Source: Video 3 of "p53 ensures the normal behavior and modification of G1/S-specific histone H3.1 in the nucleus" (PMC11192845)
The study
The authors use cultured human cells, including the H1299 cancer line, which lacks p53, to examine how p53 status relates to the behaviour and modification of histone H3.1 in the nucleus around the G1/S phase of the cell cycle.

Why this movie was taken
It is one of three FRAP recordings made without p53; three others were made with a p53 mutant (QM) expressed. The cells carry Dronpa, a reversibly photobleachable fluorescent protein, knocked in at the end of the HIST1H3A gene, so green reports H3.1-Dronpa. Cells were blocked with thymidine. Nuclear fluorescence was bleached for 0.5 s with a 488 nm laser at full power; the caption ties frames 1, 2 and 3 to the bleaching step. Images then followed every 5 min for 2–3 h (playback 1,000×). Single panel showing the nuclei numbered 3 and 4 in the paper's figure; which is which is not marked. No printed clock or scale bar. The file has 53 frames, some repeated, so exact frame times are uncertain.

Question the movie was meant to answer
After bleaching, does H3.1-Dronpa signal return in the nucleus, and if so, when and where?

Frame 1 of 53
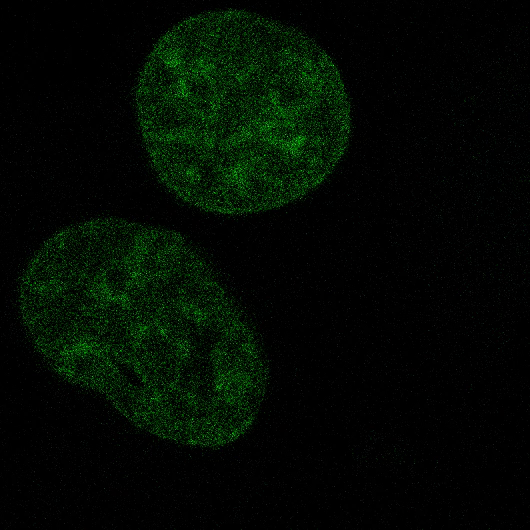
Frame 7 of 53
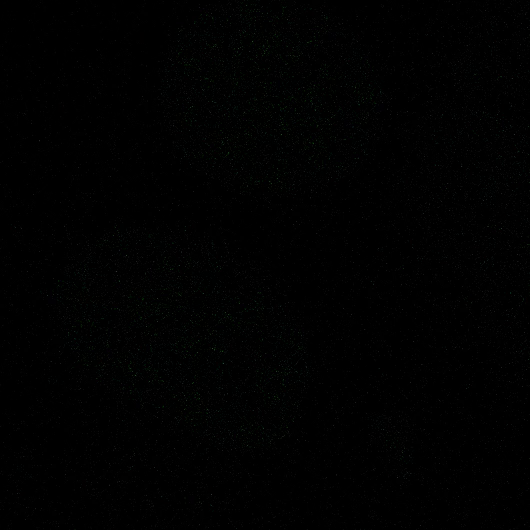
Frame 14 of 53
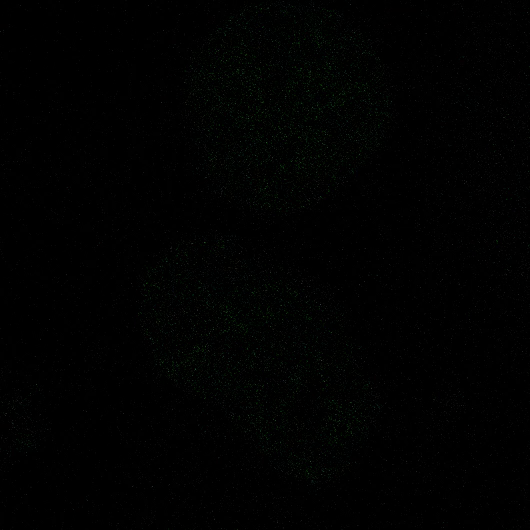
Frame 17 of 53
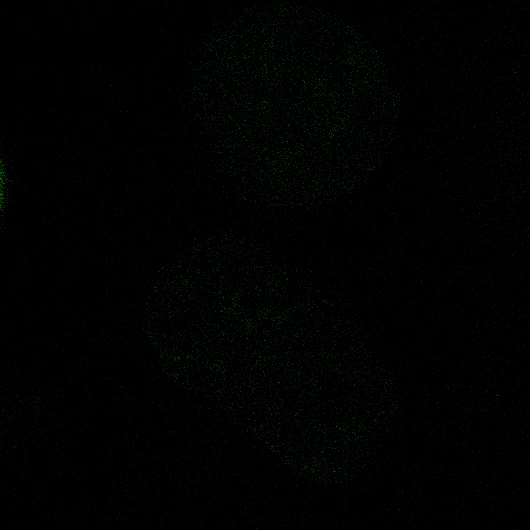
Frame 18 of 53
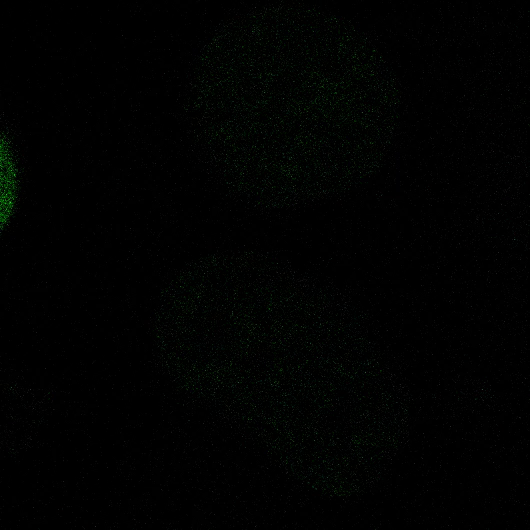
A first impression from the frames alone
Recovery starts at once and reaches nearly the same fraction in two nuclei of different starting brightness. Frames: both nuclei fall to about 1% of pre-bleach signal, rise from frame 4 without a lag, and end at about 21–23%, although the round one began about a third brighter. The gain appears across each nucleus with no rim, front or lasting focus. Established knowledge: nucleosomal H3.1 exchanges slowly, thymidine restrains replication, and Dronpa is photoswitchable. Inference: a shared fractional curve is what reactivation of old, chromatin-bound Dronpa predicts. Import and deposition could match it only if supply scales with each nucleus's existing tagged pool. The recovery may therefore report the fluorophore more than the histone.

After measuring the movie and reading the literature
Bleached histone glow returns at once, cause unsettled
In all eight bleached nuclei the tagged histone's glow began to return by the first image about 5 min later; in the one half-bleached nucleus that could be measured, the bleached part gained but the brighter strip did not, which suggests, without proving, that old tags switch back on rather than new histone entering.

The tests that would settle the cause, a bleach in fixed cells, one with protein synthesis blocked, and a 405 nm pulse, are not among these movies. What follows separates what is seen from what is inferred.

Seen: both nuclei of the main movie fell to about 1-2% of their starting signal, brightened again by the first later image and ended at 20-24%, with no lag and no new rim. Prompt recovery holds in 8 of 8 bleached nuclei in six movies. The shared fraction is only approximate: the brighter nucleus gains 13% more of its own starting signal on average and 20% more late, and movies range from about 15% to 30% at the same frame. Two similar curves cannot tell reactivated old molecules from imported new ones.

The best test is a half-bleached nucleus in Video 4, 1 of 1 that could be measured. Its bleached part gained 0.57 units per frame; its brighter strip gained 0.09, not different from zero. The edge stayed visible for about twenty frames, so histone hardly mixed. One untargeted nucleus in that field drifted slightly down. New supply should have brightened both, unless focus or imaging loss hid it. In Video 2 the returning signal carried the pre-bleach texture (r 0.60-0.75; wrong rotations at most 0.17).

Against this, I extended the texture test to all eight nuclei. It was clear in every frame only in Video 2, mostly positive in both main-movie nuclei and Video 1, marginal in one Video 6 nucleus, and absent or nearly so in Video 4, Video 5 and the other Video 6 nucleus; an unbleached nucleus passed. Part of the early match is unbleached residue. Off-target dimming in Video 4 was not regained, Video 2's nucleolus did not recover in proportion, and neighbours in Videos 5 and 1 rose while moving into view.

On balance I favour old, bound Dronpa switching back on as the larger part, at about even odds, with import next. Recalled thermal relaxation of Dronpa lies within about two- to three-fold of the observed rates, but whether warmth or imaging light makes up the rest is untested.

The paper shows image strips without a curve and reads them as entry followed by tethering. False FRAP recovery through photoswitching is known for a GFP-tagged histone (PMC4169462). What is left as new is its possible application to these H3.1-Dronpa recordings.

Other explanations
(a) Import and deposition of newly made H3.1 (the authors' reading), about 0.3 as the larger part. For: immediate gain, rising neighbours in V5 and V1, no pattern memory in V4 bleached and V6 L; deposition over all chromatin could also recreate the pattern. Against: flat strip (1 of 1) and flat untargeted V4 nucleus, though focus or imaging loss could hide a gain. (b) Balanced turnover, new H3.1 replacing degraded H3.1, about 0.1: fits a flat strip but needs 15-30% turnover in 2-4 h of a histone known to be stable. (c) Redistribution from elsewhere in the nucleus, including above and below the focal plane, about 0.07. Against: V4's edge persists and its strip does not dim. (d) Focus or display artefact as the whole cause, about 0.03. Against: 8 of 8 nuclei rise.

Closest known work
Nearest: PMC4169462 (passages read). Photoswitching of fluorescent proteins gives false FRAP recovery, including up to 60-fold overestimation of the fast H2B-GFP component. Same: recovery on a bound histone that reports the fluorophore. Left as new: only the application to H3.1-Dronpa over hours, with the half-bleached V4 nucleus as internal evidence (n = 1). PMC3795045 (passages read): GFP-H3.1 is mostly stably bound with a free pool; 100 s FRAP, so synthesis is negligible there. PMC3786930 (passages read): Phanta, a different photochromic protein, half-time 18 min at 21 C and 5 min at 37 C. PMC12672575 (passages read): rsEGFP2 thermal recovery takes several hours. PMC3318116: not in the open collection. Ando 2004 on Dronpa: cited by the source, recalled only.

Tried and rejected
Equal fractions as proof of reactivation: rejected; two nuclei drift to a ratio of 1.20 and movies differ two-fold. Pattern memory as a general feature: rejected; clear in V2 only. The nuclei with better matches were those without p53, but they also had stronger pre-bleach texture than V5 and V6 L (CV 0.26-0.30 against 0.16-0.22), so no p53 effect is claimed. Recovery of off-target dimming: inconclusive, flat or falling in V4 and V6, rising in V5 and V1. V6's corner-bleached nucleus leaves view too soon. Automatic tracking failed in V1; late V4 and V6 L masks merge with neighbours and were not used. Strip values in V4 come from a fixed column band through a moving nucleus, so their errors are fit errors only.

